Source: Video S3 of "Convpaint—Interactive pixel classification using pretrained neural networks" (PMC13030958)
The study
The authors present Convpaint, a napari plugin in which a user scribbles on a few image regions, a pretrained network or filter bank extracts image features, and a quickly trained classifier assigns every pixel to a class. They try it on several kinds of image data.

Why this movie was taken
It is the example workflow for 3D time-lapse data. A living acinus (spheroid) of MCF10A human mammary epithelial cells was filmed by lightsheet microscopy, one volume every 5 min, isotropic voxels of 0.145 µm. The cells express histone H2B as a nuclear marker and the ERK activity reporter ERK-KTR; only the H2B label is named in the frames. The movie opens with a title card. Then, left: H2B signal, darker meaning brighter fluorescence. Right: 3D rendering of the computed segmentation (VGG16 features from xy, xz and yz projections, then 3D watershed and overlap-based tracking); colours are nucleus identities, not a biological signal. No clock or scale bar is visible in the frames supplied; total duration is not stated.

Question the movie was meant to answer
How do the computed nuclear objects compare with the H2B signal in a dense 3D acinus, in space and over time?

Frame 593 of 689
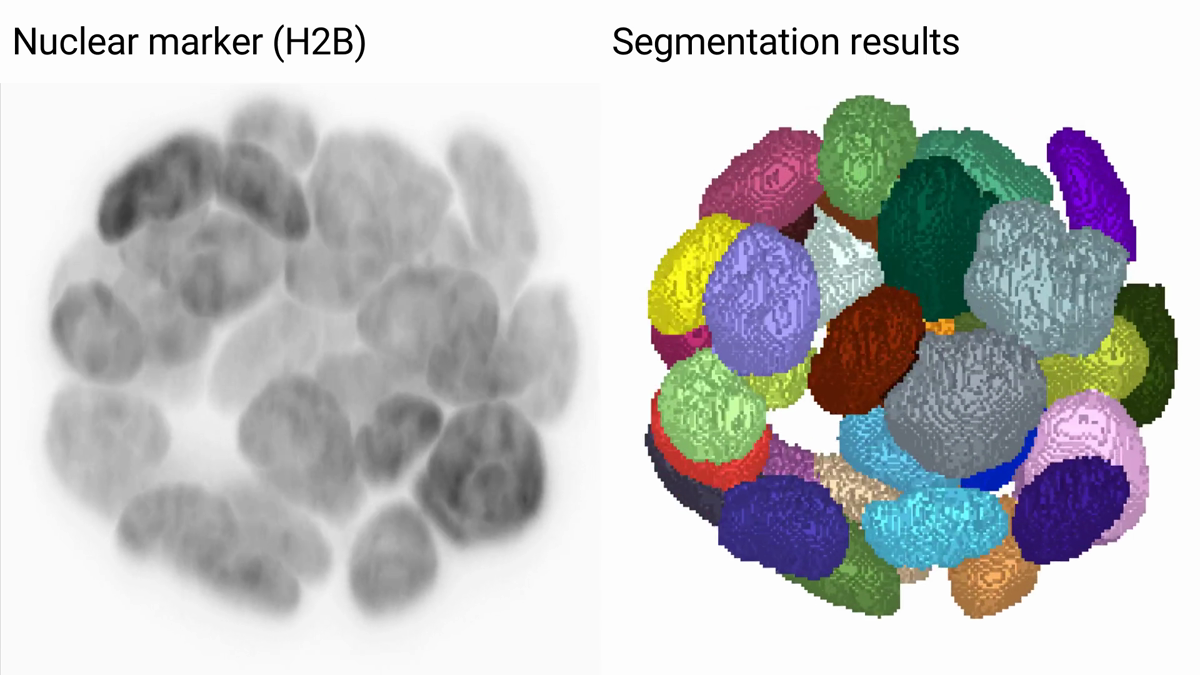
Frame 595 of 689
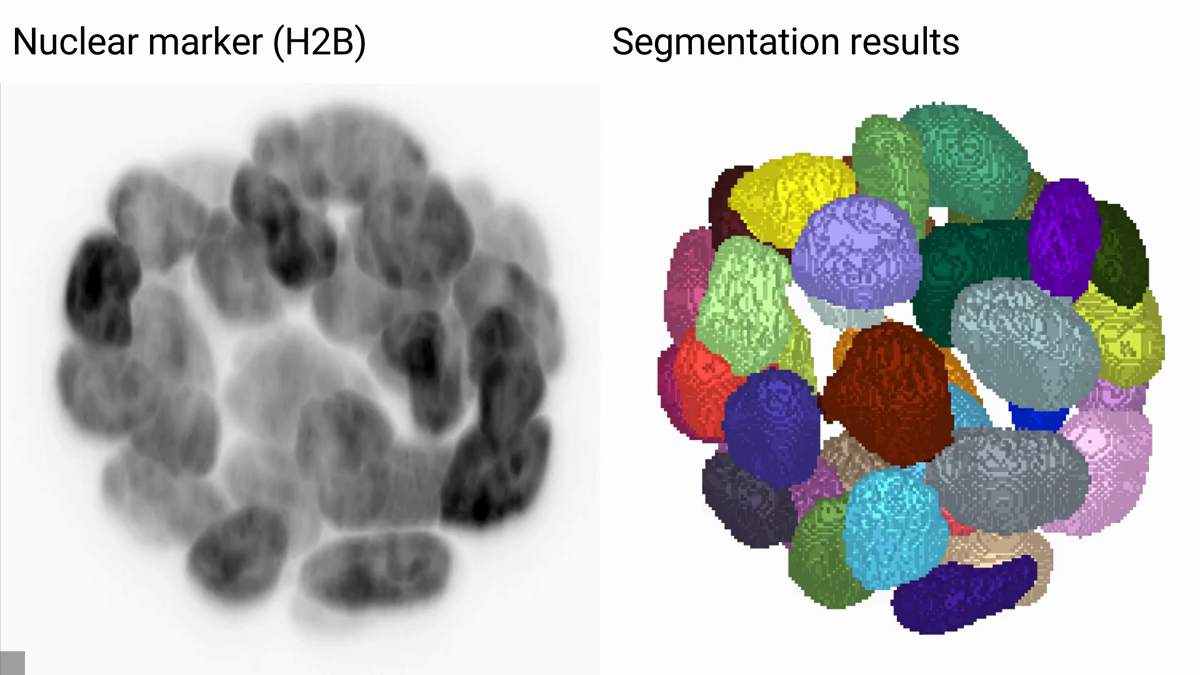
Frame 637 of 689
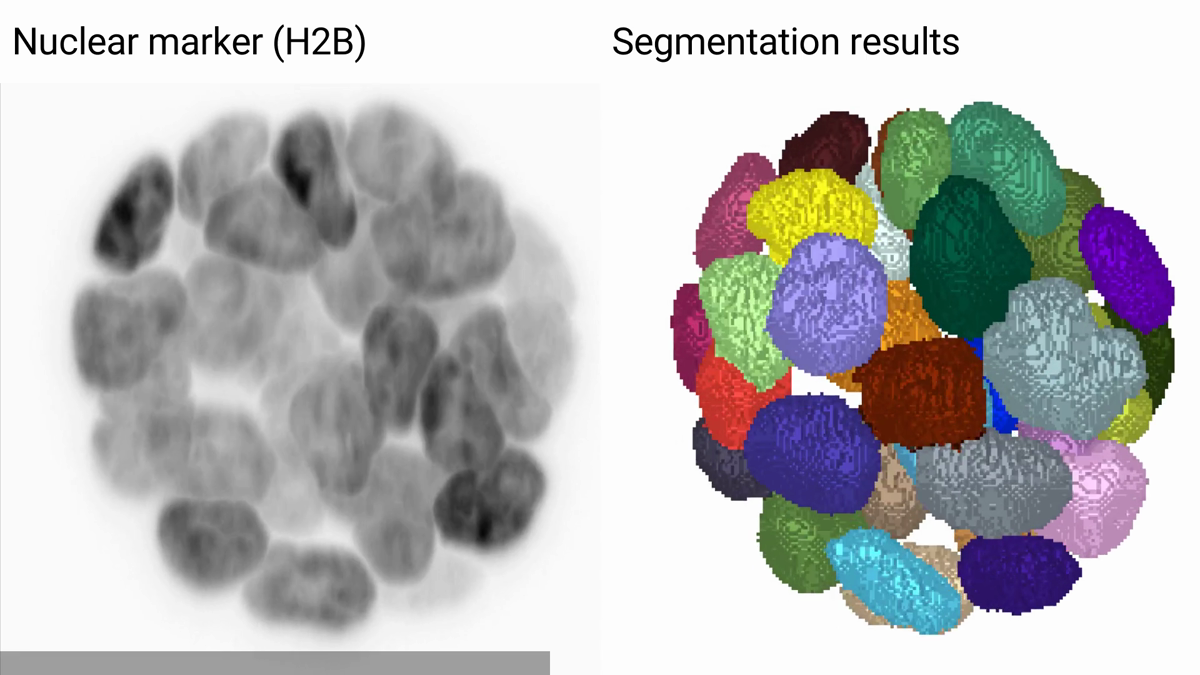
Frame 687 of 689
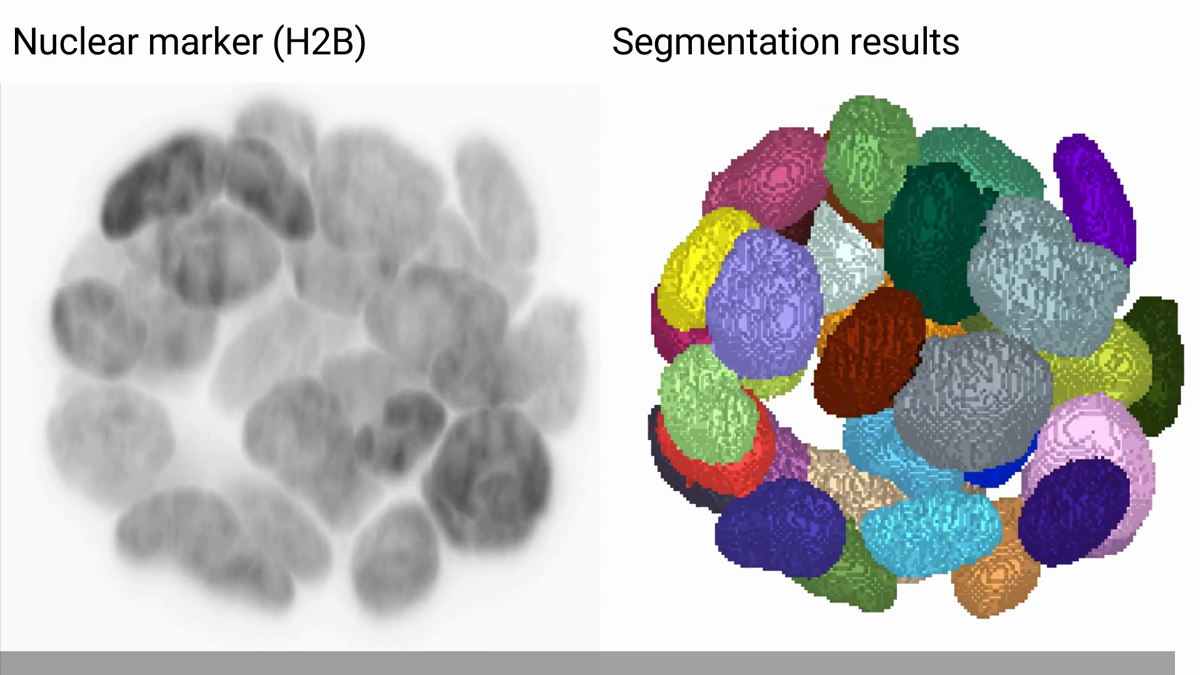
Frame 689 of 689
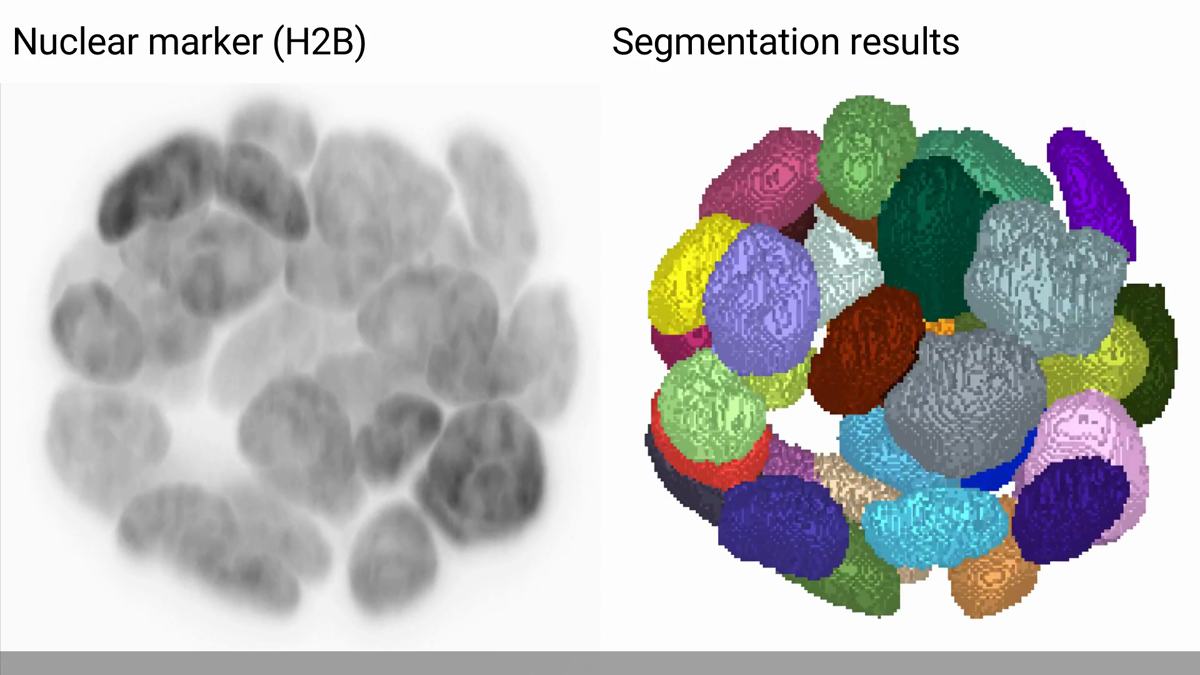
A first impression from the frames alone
Two walls of one acinus move in turn and in opposite senses. Seen: nuclei at the rim and far wall first drift clockwise while the near wall shows no common turn. Later the near wall circulates counter-clockwise as the far wall slows. The same run, shown earlier at full speed (499-545), gives the same order. Known: whole acini can rotate coherently. Inference: separate groups of cells may polarise at different times, with a shear band between them and polarity spreading or switching across the shell. A turn about an axis that itself changes is the main rival, because depth is not shown.

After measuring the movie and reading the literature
One cell ball reverses unevenly while turning
In one ball of human breast cells filmed for roughly four hours, the nuclei facing the viewer and those at the rim both began and ended turning mostly the same way, but the facing side switched from clockwise to anticlockwise before the rim did, so for part of the movie they turned differently.

What cannot be tested comes first: there is one acinus, no true depth and no polarity marker. The claim concerns this acinus only, and mechanism is untested.

A mammary acinus is a shell of cells that often rotates in its matrix. The first reader saw two walls move in turn and in opposite senses. I measured the rim in raw H2B and the near wall in coloured labels, after removing whole-body jitter. The slow replay has 48 time points; the fast loop is the same data.

In the first quarter 8 of 12 near nuclei and 12 of 12 rim sectors went clockwise. In the second, 8 of 12 near nuclei went anticlockwise while 10 of 12 rim sectors stayed clockwise. In the third, 11 of 12 near nuclei went anticlockwise and the rim was split, 5 of 11 clockwise. In the last, 10 of 12 near nuclei and all 11 rim sectors went anticlockwise. So the walls share a sense at both ends and are clearly opposed in one quarter of four. The near-rim difference excludes zero in two of four. The rim turned 15 degrees clockwise, slowed and reversed; the near wall turned 14-19 degrees anticlockwise in the second half. Dark interior nuclei, probably far wall, slowed without clearly reversing. The reader's pattern is therefore partly right, and missed the rim's own reversal.

Several results go the other way. The four most central near nuclei went anticlockwise throughout. Early near-wall motion is mostly not distinguishable from disorder. Pale interior patches barely turned. A single rigid rotation explains 13-54% of motion, below rigid controls even with 20 px of added noise against 2.4 px measured jitter, but narrowly in one window, and occlusion bias and depth error were not simulated. A rigid turn with strong individual cell wandering remains the main rival.

The best account is a weak collective rotation that reverses, the near wall first. A shear band or groups polarising in turn is not shown.

The source paper plots grey tracks with rim arcs (Fig S3D). Keyword searches of text and supplements found no statement on rotation, and Fig 2L only shows stills. The nearest opened work, PMC10039078, already reports stochastic rotation, axis changes and opposed residual flow in MCF10A spheroids. What is left as new is the order of a reversal in one acinus, which I hold at 10%. The deposited volumes (S-BIAD1134) could settle it.

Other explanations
1) One time-varying rigid rotation, with uncorrelated cell motion or measurement bias on top: 20%. Against: joint R2 0.42, 0.13, 0.26, 0.54 lies below every rigid control with near-wall noise of 5-20 px, narrowly in the first window (0.42 against minimum 0.44), while measured frame-to-frame jitter is 2.4 px. For: slow occlusion bias and errors in assumed depth were not simulated, and ordinary cell wandering would act as large noise. A pure rigid turn, the reader's stated refutation, is disfavoured, not excluded.
2) Separate groups polarising in turn with a shear band (first reader): 10%. Walls share sense at start and end; no band resolved; no marker. For: the near wall is clearly ccw only from about tp 24.
3) Steady twist between near wall and rim plus a reversing body turn: 10%. For: half-movie offsets of about -14 and -18 deg, central nuclei ccw throughout. Against: not significant in 2 of 4 windows.
4) Label, tracking or projection artefact: 5%. Rim comes from raw H2B; dropping the merged mask kept the result. A moving camera would shift both panels alike.

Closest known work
Nearest: PMC10039078 (opened, passages). MCF10A spheroids with 3D-tracked nuclei show stochastic global rotation, usually stable axes with random reorientation, and, after rotation is subtracted, a velocity wave in which one side moves with and the opposite side against the rotation, with four vortices. Same: cell line, geometry, opposed departures from rigid motion. Left as new: only that one wall may change sense before the rim during a reversal, in one acinus.
PMC7903752 (opened): pancreas and cholangiocarcinoma organoids, light-sheet nuclear tracking, uniform monolayer rotation.
PMC4686989 (opened): 2D model; fluid-like shear, and direction reversal after synchronous division.
PMC3277511, PMC3538193 (not available): coherent motion of mammary acini, known only as citations.

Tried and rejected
Went against or limited the reading: central near nuclei ccw in both halves; random-direction and leave-one-out tests fail for most early near-wall windows; near-rim difference not significant in 2 of 4 windows; adding 20 px of noise to a rigid body brings R2 down to 0.40-0.71, close to the data in some windows; pale interior patches hardly turn.
Technical: a check returned nothing; a check merged gray nuclei and was replaced; a check returned nothing and was rerun lighter; montage-to-frame matching was inconclusive; innermost annulus too noisy. The first report said the walls move in turn with no early near-wall turn; the counts in a check narrowed this.

